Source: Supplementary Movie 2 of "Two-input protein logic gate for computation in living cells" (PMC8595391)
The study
The authors engineer focal adhesion kinase (FAK), an enzyme found at cell-matrix adhesions, so that it can be controlled from outside. In the version used here, Ch-FAK, a uniRapR module inserted in the kinase domain makes the enzyme responsive to the drug rapamycin.

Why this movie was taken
It is the no-rapamycin condition of a cell migration experiment; a companion movie shows rapamycin-treated cells. Human MDA-MB-231 breast cancer cells transfected with Ch-FAK were placed on a soft polyacrylamide gel (8.6 kPa) printed with fluorescently labelled collagen type-1 lines that imitate matrix fibres. Left panel: the cells, in what appears to be transmitted light, so transfected and untransfected cells cannot be told apart by colour. Right panel: the collagen micropattern, a lattice of narrow diamonds, shown in white. Imaging used a 10x objective. The printed clock runs from 0 to about 16 h over 177 frames, about 5.5 min apart. The scale bar's length is not stated.

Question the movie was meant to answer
How do Ch-FAK-transfected cells without rapamycin behave and move on the collagen pattern over time?

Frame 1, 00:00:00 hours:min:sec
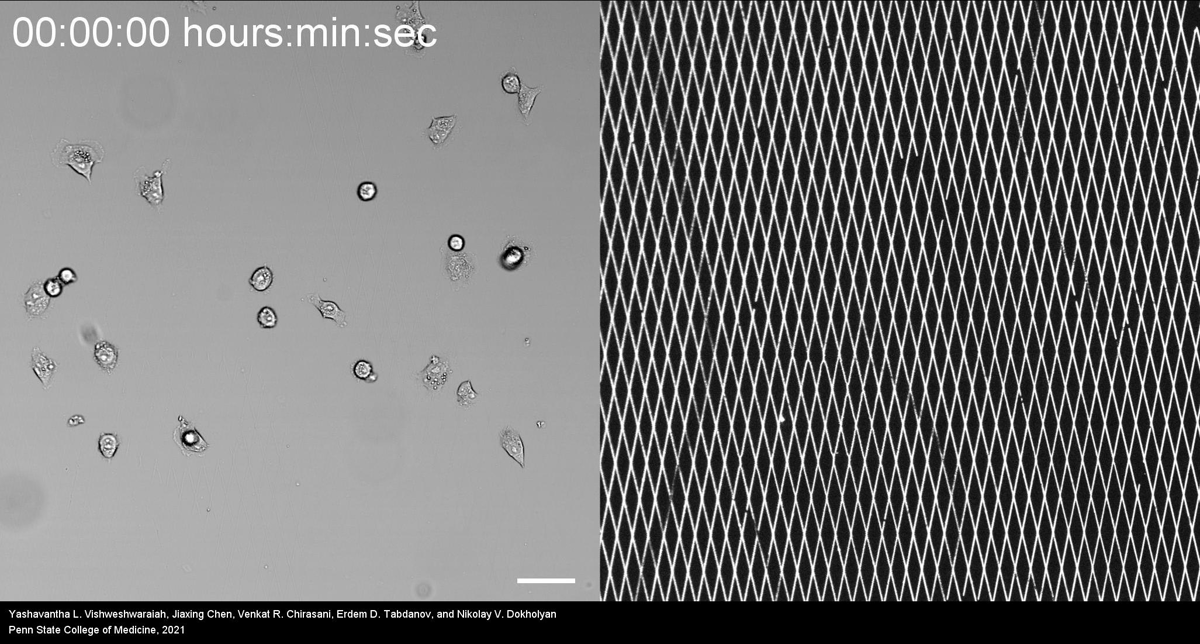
These breast cancer cells are gripping narrow collagen lines on a gel soft enough to deform under their pull. In cells of this type, integrins bind collagen and cluster into focal adhesions, which link the matrix to contractile actomyosin. FAK is recruited there and, with Src, phosphorylates partners such as paxillin, promoting adhesion turnover and Rac-driven protrusion. Because adhesion is largely confined to the lines, cells on such patterns tend to align and crawl along them (contact guidance), and the crossings of the diamond lattice offer a choice of track. In Ch-FAK, the uniRapR insert is designed to keep the kinase domain distorted until rapamycin stabilises it, so without drug the engineered enzyme should be largely inactive. The movie therefore records baseline behaviour, although any endogenous FAK could still support movement, and transfected cells cannot be picked out here.

At time zero the population is sparse and unevenly attached. Several cells are round and highly refractile, so they are weakly adhered, still settling, dividing or dying; one frame cannot say which. Others have flattened, with thin ruffled margins or short tapered ends, showing that adhesion and protrusion have begun. Few are strongly elongated along the diamonds' long axis, so guidance by the collagen is at most partial, and migration cannot yet be judged.

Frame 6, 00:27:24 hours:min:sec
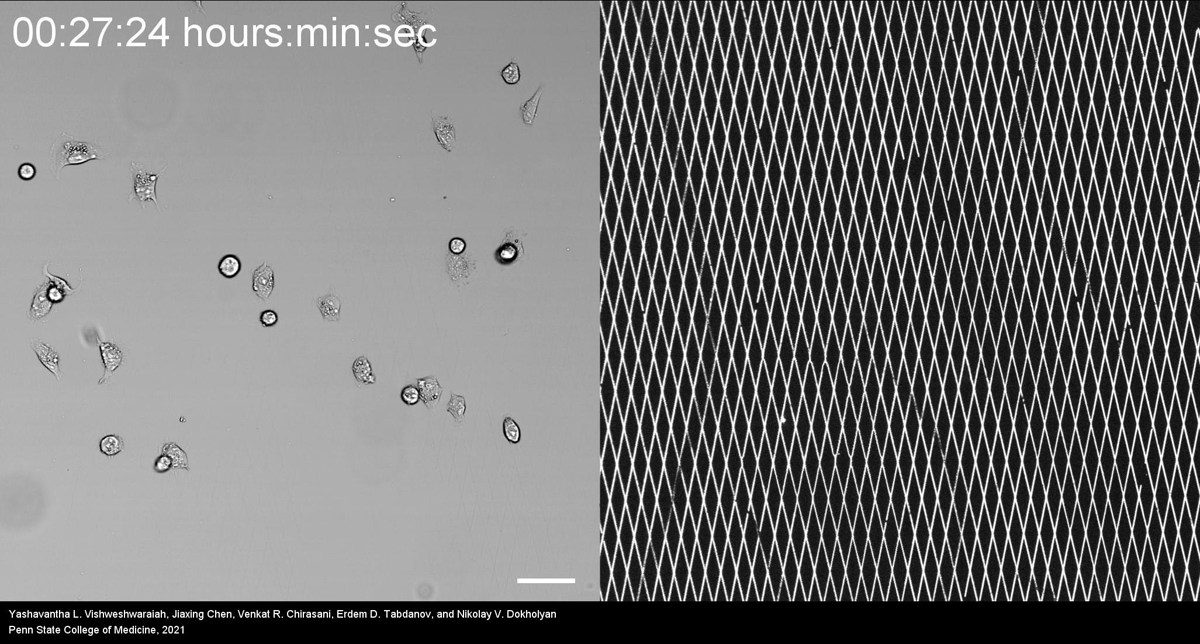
The population is sorting into cells that gain a hold on the collagen and cells that have none. Several round cells appear or shift many cell diameters within one 5.5 min interval, too fast for crawling, so they are probably loose cells carried by the medium; one comes to rest against a spread neighbour. Other round cells lose refractility and flatten, and one near the centre lengthens along the diamonds' long axis, as expected when new integrin adhesions on the lines support actin-driven spreading.

Adhesion is still reversible. A two-tipped cell pulls in its ends and becomes compact within about 16 min. Another stays elongated until 21:55, then rounds abruptly by 27:24, through either adhesion release and actomyosin contraction or entry into mitosis; only later division would tell. Attached cells change shape more than they travel, so sustained guidance is not yet evident, and none of this can be assigned to Ch-FAK.

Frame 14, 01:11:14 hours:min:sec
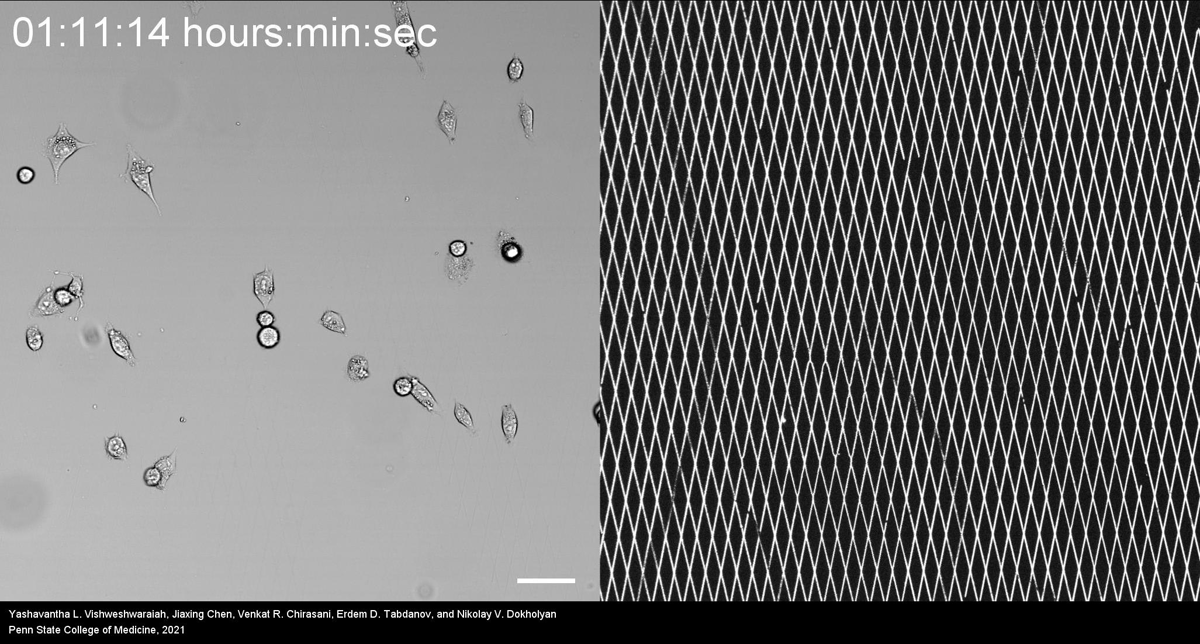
The attached cells are now reading the collagen geometry: more of them polarise into spindles, roughly along the diamonds' long axis or its slanted sides. An oval, refractile cell flattens into a two-tipped spindle, and several broad or ragged neighbours narrow to tapered ends. Adhesions confined to the lines probably let actomyosin tension build along them while unsupported edges withdraw. One cell instead becomes star-shaped, with thin arms in several directions, as if holding several lines at once.

The grip is still being renegotiated. One cell retracts its tail by 43:50, then re-extends as a spindle by 54:48; another compacts, elongates along the pattern, then rounds again by 01:11:14. A round cell flattens without dividing, so its rounding was probably not mitotic. One large round cell slides past a spread cell and stops against a smaller round one, probably by drift.

Most attached cells move only about a cell length or less, so alignment is preceding sustained migration. Whether Ch-FAK contributes cannot be judged.

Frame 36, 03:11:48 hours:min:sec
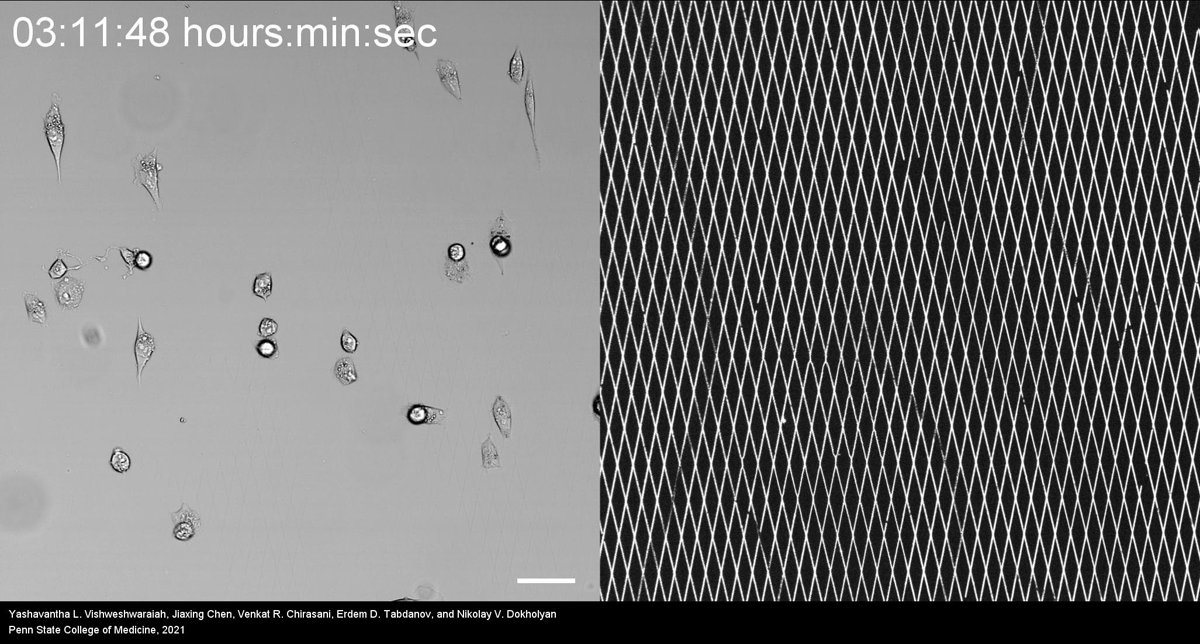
Alignment is now turning into directed but slow crawling, as some cells commit to one track. The star-shaped cell gives up its side arms and becomes a spindle with a long tail, probably because adhesions on one axis won the tension contest. Two other cells stretch strongly along the diamonds' long axis, one roughly doubling in length with little net travel, so its front and rear grips probably hold each other in balance. Others do advance: one spindle moves about a cell length along the pattern, and a spread cell near the lower edge progresses steadily with a round cell attached, suggesting that some round cells ride on crawling partners.

A division has probably occurred as well. The large round cell in the touching central pair had settled on bare gel, yet between 01:33:09 and 01:38:38 it gives way to two clearly smaller bodies, one on the gel and one lifted above it. A mitotic cell holds on weakly and could drift and then split like this, although arrival of another loose cell cannot be fully excluded.

At left, a loose round cell drifts to a cluster by 01:44:07 and flattens there by 02:27:57, while a ragged cell pulls away with another round cell on it, leaving beaded strands that are probably retraction remnants. Ch-FAK's contribution remains unresolved.

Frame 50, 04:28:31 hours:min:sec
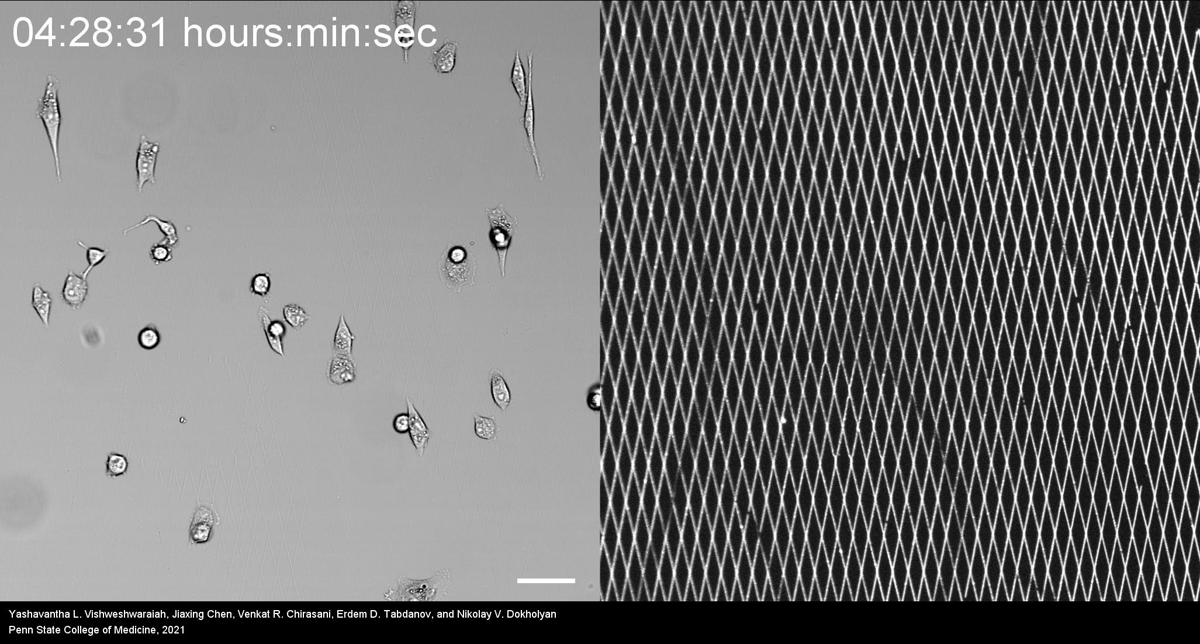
Adhesion is turning over in both directions: some cells convert a weak hold into polarised grip, while established spindles can still lose theirs. In the central group, the body left on the gel by the probable division flattens and emerges as a spindle beneath the round one, and the small cell beside it spreads too, so at most one of the two presumed daughters has regained grip. Near the lower right, a spread cell narrows along a diamond side while keeping its round partner. The long spindle at upper right stretches further, now alongside its neighbour. On the far-right spread cell, the large refractile rider resolves by 03:33:43 into two overlapping bodies, probably cells that had been stacked, though division is possible.

In contrast, the centre-left spindle starts to shorten by 03:39:12, is a teardrop with one remaining process by 03:44:40, and is a refractile ball from 04:06:36. Actomyosin contraction after adhesion release or mitotic entry would fit; no daughters have appeared. Two other spindles shorten into ovals as they shift modestly along the pattern, probably by losing end adhesions. At left, a compact cell moves off its broad neighbour, but its thin forked process swings round and bridges back to that neighbour by 04:17:33. Guidance remains reversible, with no visible clue to Ch-FAK's role.

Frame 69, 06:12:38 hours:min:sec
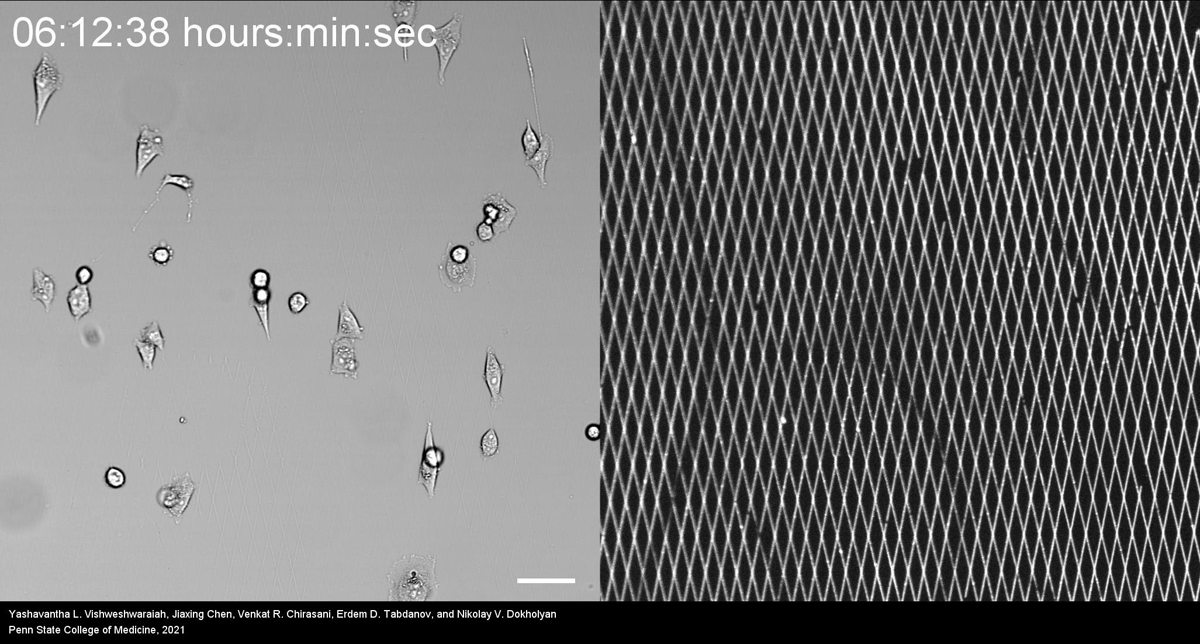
Division now visibly joins adhesion turnover in reshaping this population. The isolated refractile ball at centre-left, formerly a spindle, is single at 05:06:52 and two smaller touching balls by 05:12:21; both flatten between 05:45:14 and 06:01:40. Its earlier collapse was therefore mitotic rounding, held for about an hour, and the daughters rebuild spread adhesions within roughly another hour.

Migration also gains ground. A hooked cell pulls away from its round companion as an arched body trailing two beaded strands, probably retraction fibres still anchored to collagen; the companion stays behind, ringed by small blebs, so riding is not obligatory. On the far-right spread cell, one of the two round bodies likewise slips off its partner by 05:45:14 and flattens onto the gel by 05:56:12, showing that a rider can regain its own grip. At upper right, the spindle pair moves along the pattern and one long thin tail persists behind them, suggesting that rear release lags behind body advance. The lower-right spindle advances with its rider.

Guidance remains reversible: one compact cell is a slim spindle by 05:17:50, then broadens and is oval again by 06:12:38, without dividing so far. Ch-FAK's role in any of this is still unresolved.

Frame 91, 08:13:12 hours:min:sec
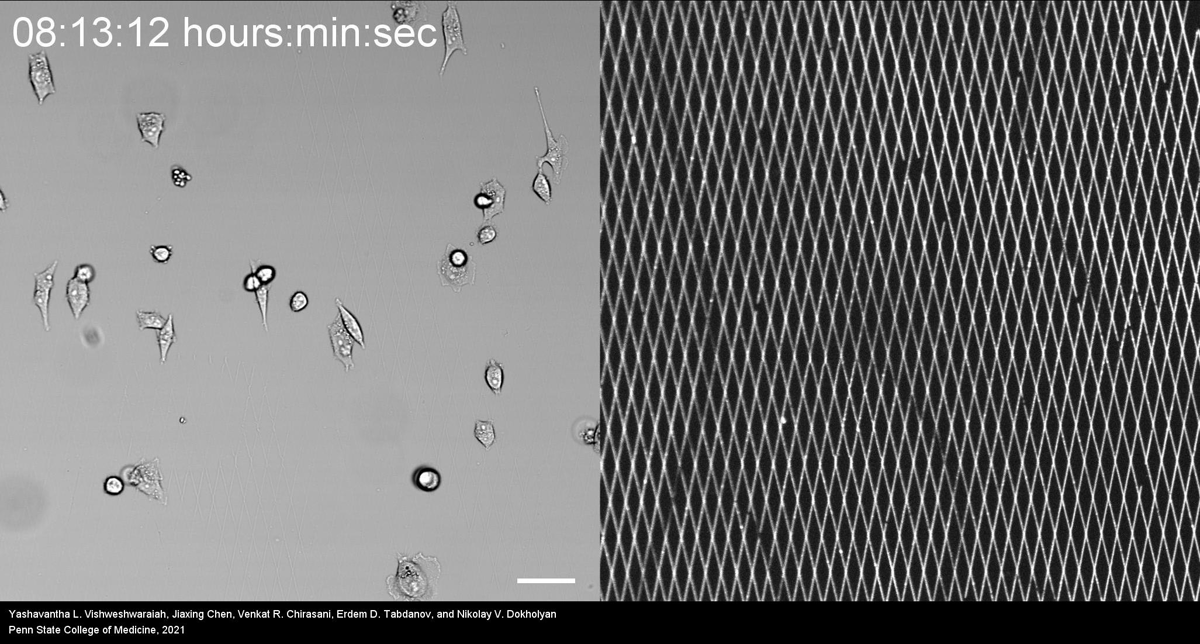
Cell death now appears to join division and adhesion loss in this population. The arched cell keeps its beaded strands until at least 07:12:55, then by 07:34:50 has collapsed into a cluster of blebs that stays compact and knobbly. Blebbing with shrinkage suggests apoptosis, in which actomyosin contraction lifts membrane off a failing cortex, though no death marker confirms it. My earlier reading of its retreat as migration is therefore doubtful; it may already have been losing its grip. At the right edge a round refractile cell takes another course: from about 06:34:33 it swells into a pale, thin-walled balloon around a shrunken granular body. Swelling of this kind suggests lytic death, which typically ends in membrane rupture (PMC6994697).

The lower-right spindle shortens from both ends over about an hour, then by 07:34:50 vanishes into a large refractile ball with its rider. Mitotic rounding or detachment would fit; no daughters have appeared. At upper right, the long tail shortens by roughly half between 06:12:38 and 07:34:50, so its end anchor does give way.

Elsewhere the daughters become parallel spindles by 07:34:50, although one later broadens and turns crosswise, and in the central pair one cell narrows and slides alongside its neighbour. Division thus need not erase the ability to read the pattern.

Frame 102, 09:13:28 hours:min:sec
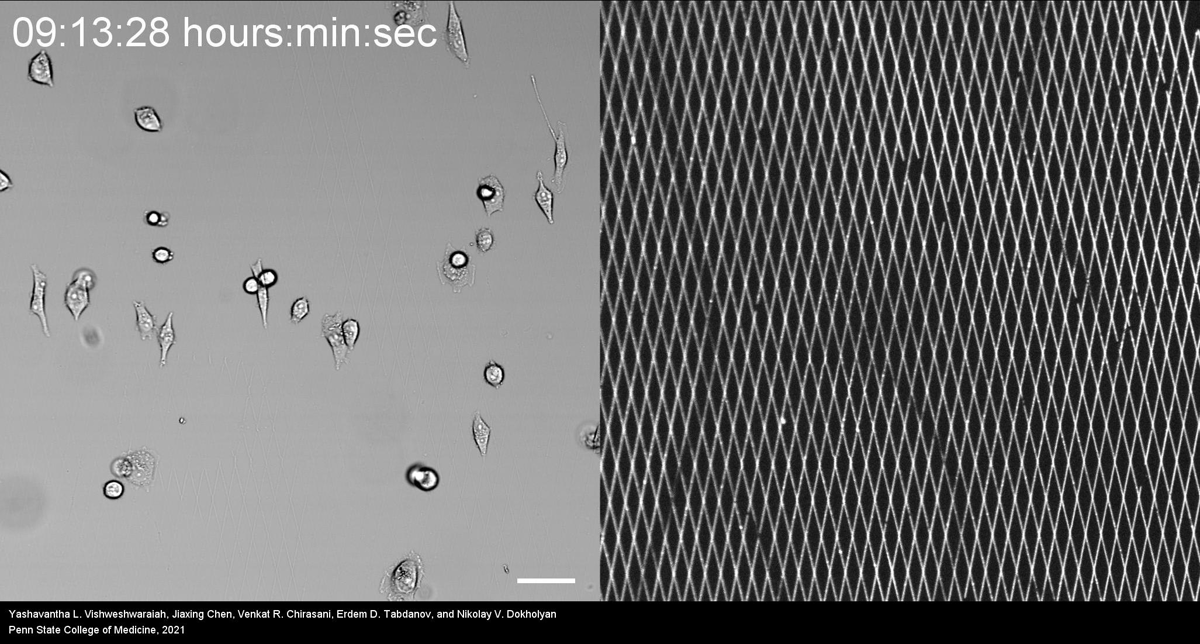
Adhesion turnover continues with little net migration, and grip is gained and lost in neighbouring cells. The probable daughter that had turned crosswise narrows and realigns beside its sister by 08:46:04, showing that its loss of orientation was temporary. Near the right side, a compact cell sharpens into a spindle, and the two upper-right spindles separate slightly as one lengthens; the other's long tail now grows outward again at its tip, so it behaves as an active process and not only as a rear that is slow to release.

Loss can be abrupt: in the central pair, the narrow partner is a spindle at 08:51:33 but a compact oval by 09:02:31. Rapid contraction after its end adhesions failed is likely, although mitotic rounding is possible. At upper left, a tapered cell withdraws its tip more gradually.

The blebbed cell leaves its site after 08:35:07 and at 08:40:36 lies, still knobbly, beside the isolated round cell; by 08:46:04 it is a smooth ball with a pale fragment, as expected of detached remains carried a short way by the medium. The large lower-right ball now resolves into two overlapping bodies, but its known rider means this need not be division.

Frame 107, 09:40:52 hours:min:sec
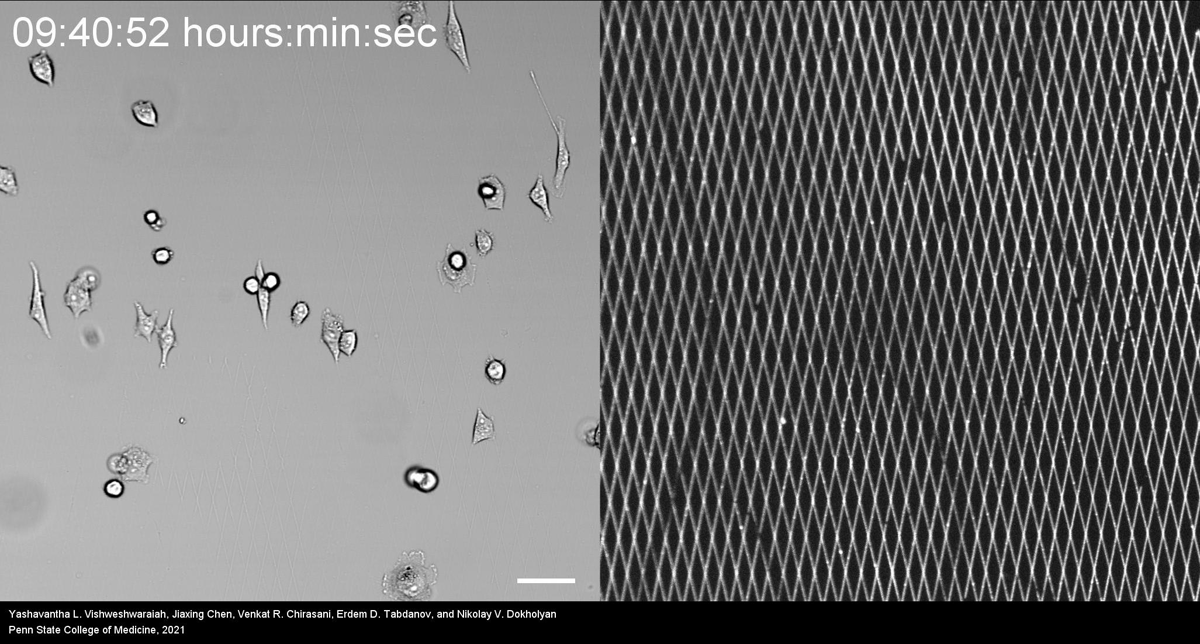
Protrusion now dominates over travel: several cells probe sideways across the collagen lines rather than along one. The broad cell at the lower edge cycles its thin, scalloped margin, spreading at 09:18:57, drawing in to a thicker oval by 09:29:55, then fanning out again by 09:35:24. Such reversals within minutes suggest Rac-driven actin sheets that repeatedly outrun their adhesions and are pulled back. Below the single round cell at right, a spindle widens into a triangle by 09:29:55 and keeps one straight side. It has probably retained one collagen line while reaching a neighbouring one. One probable daughter likewise becomes ragged and multi-pointed beside its spindle sister.

In the central pair, the compacted partner becomes less refractile and more angular without dividing, favouring transient adhesion loss over the mitotic rounding I had allowed. The large lower-right ball stays refractile for over two hours with no spreading daughters, making productive division less likely. The long tail at upper right still persists.

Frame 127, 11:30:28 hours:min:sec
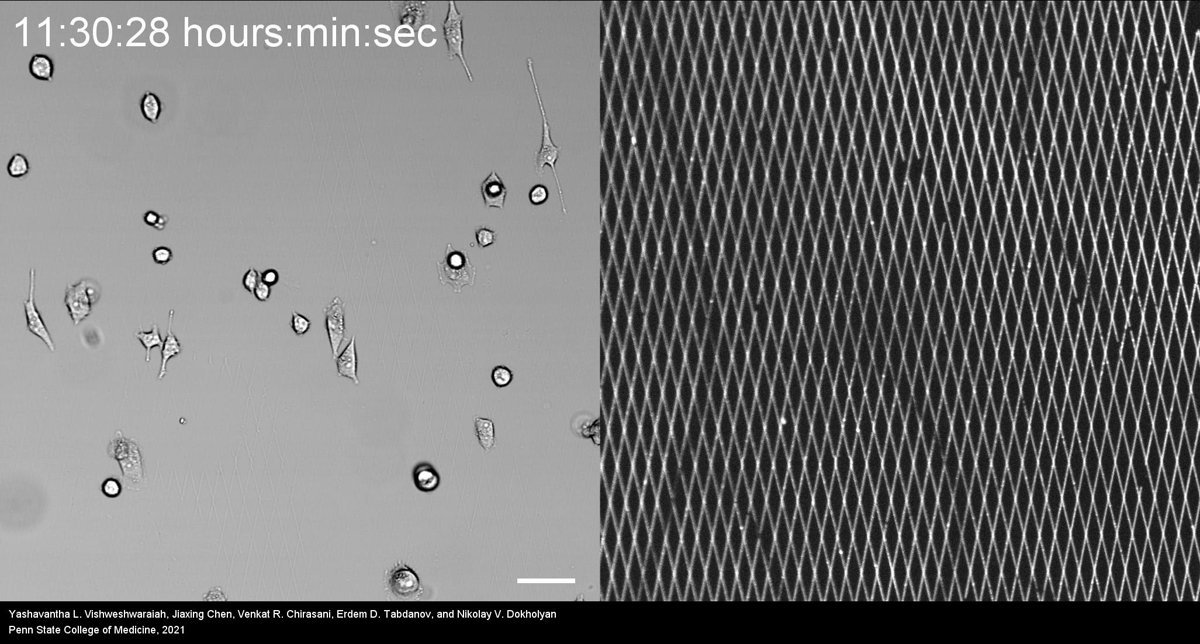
Cells are redistributing their grip, with rounding now as common as polarisation and still little net migration. In the central pair, the compact partner slips past its neighbour, fans into a triangle by 10:35:40, then narrows until both lie as spindles along the pattern. This recovery without division supports transient adhesion loss. The triangular cell at right contracts to an oval by 09:57:19, is a slim spindle by 10:19:14, then broadens and becomes blunt, so its hold on a second line was brief.

Loss is gradual in the spindle between two round cells, which draws in its ends from about 10:19:14 and finishes as an oval. It is abrupt at upper right, where one spindle becomes a refractile ball after 11:14:02, through adhesion release or mitotic entry. Its neighbour lengthens at both ends; its persistent "tail" is now thicker, so it is probably a load-bearing process rather than only a slow-releasing rear.

The lower-edge cell's sheets reappear on different sides, then largely withdraw, suggesting protrusion without stable polarity.

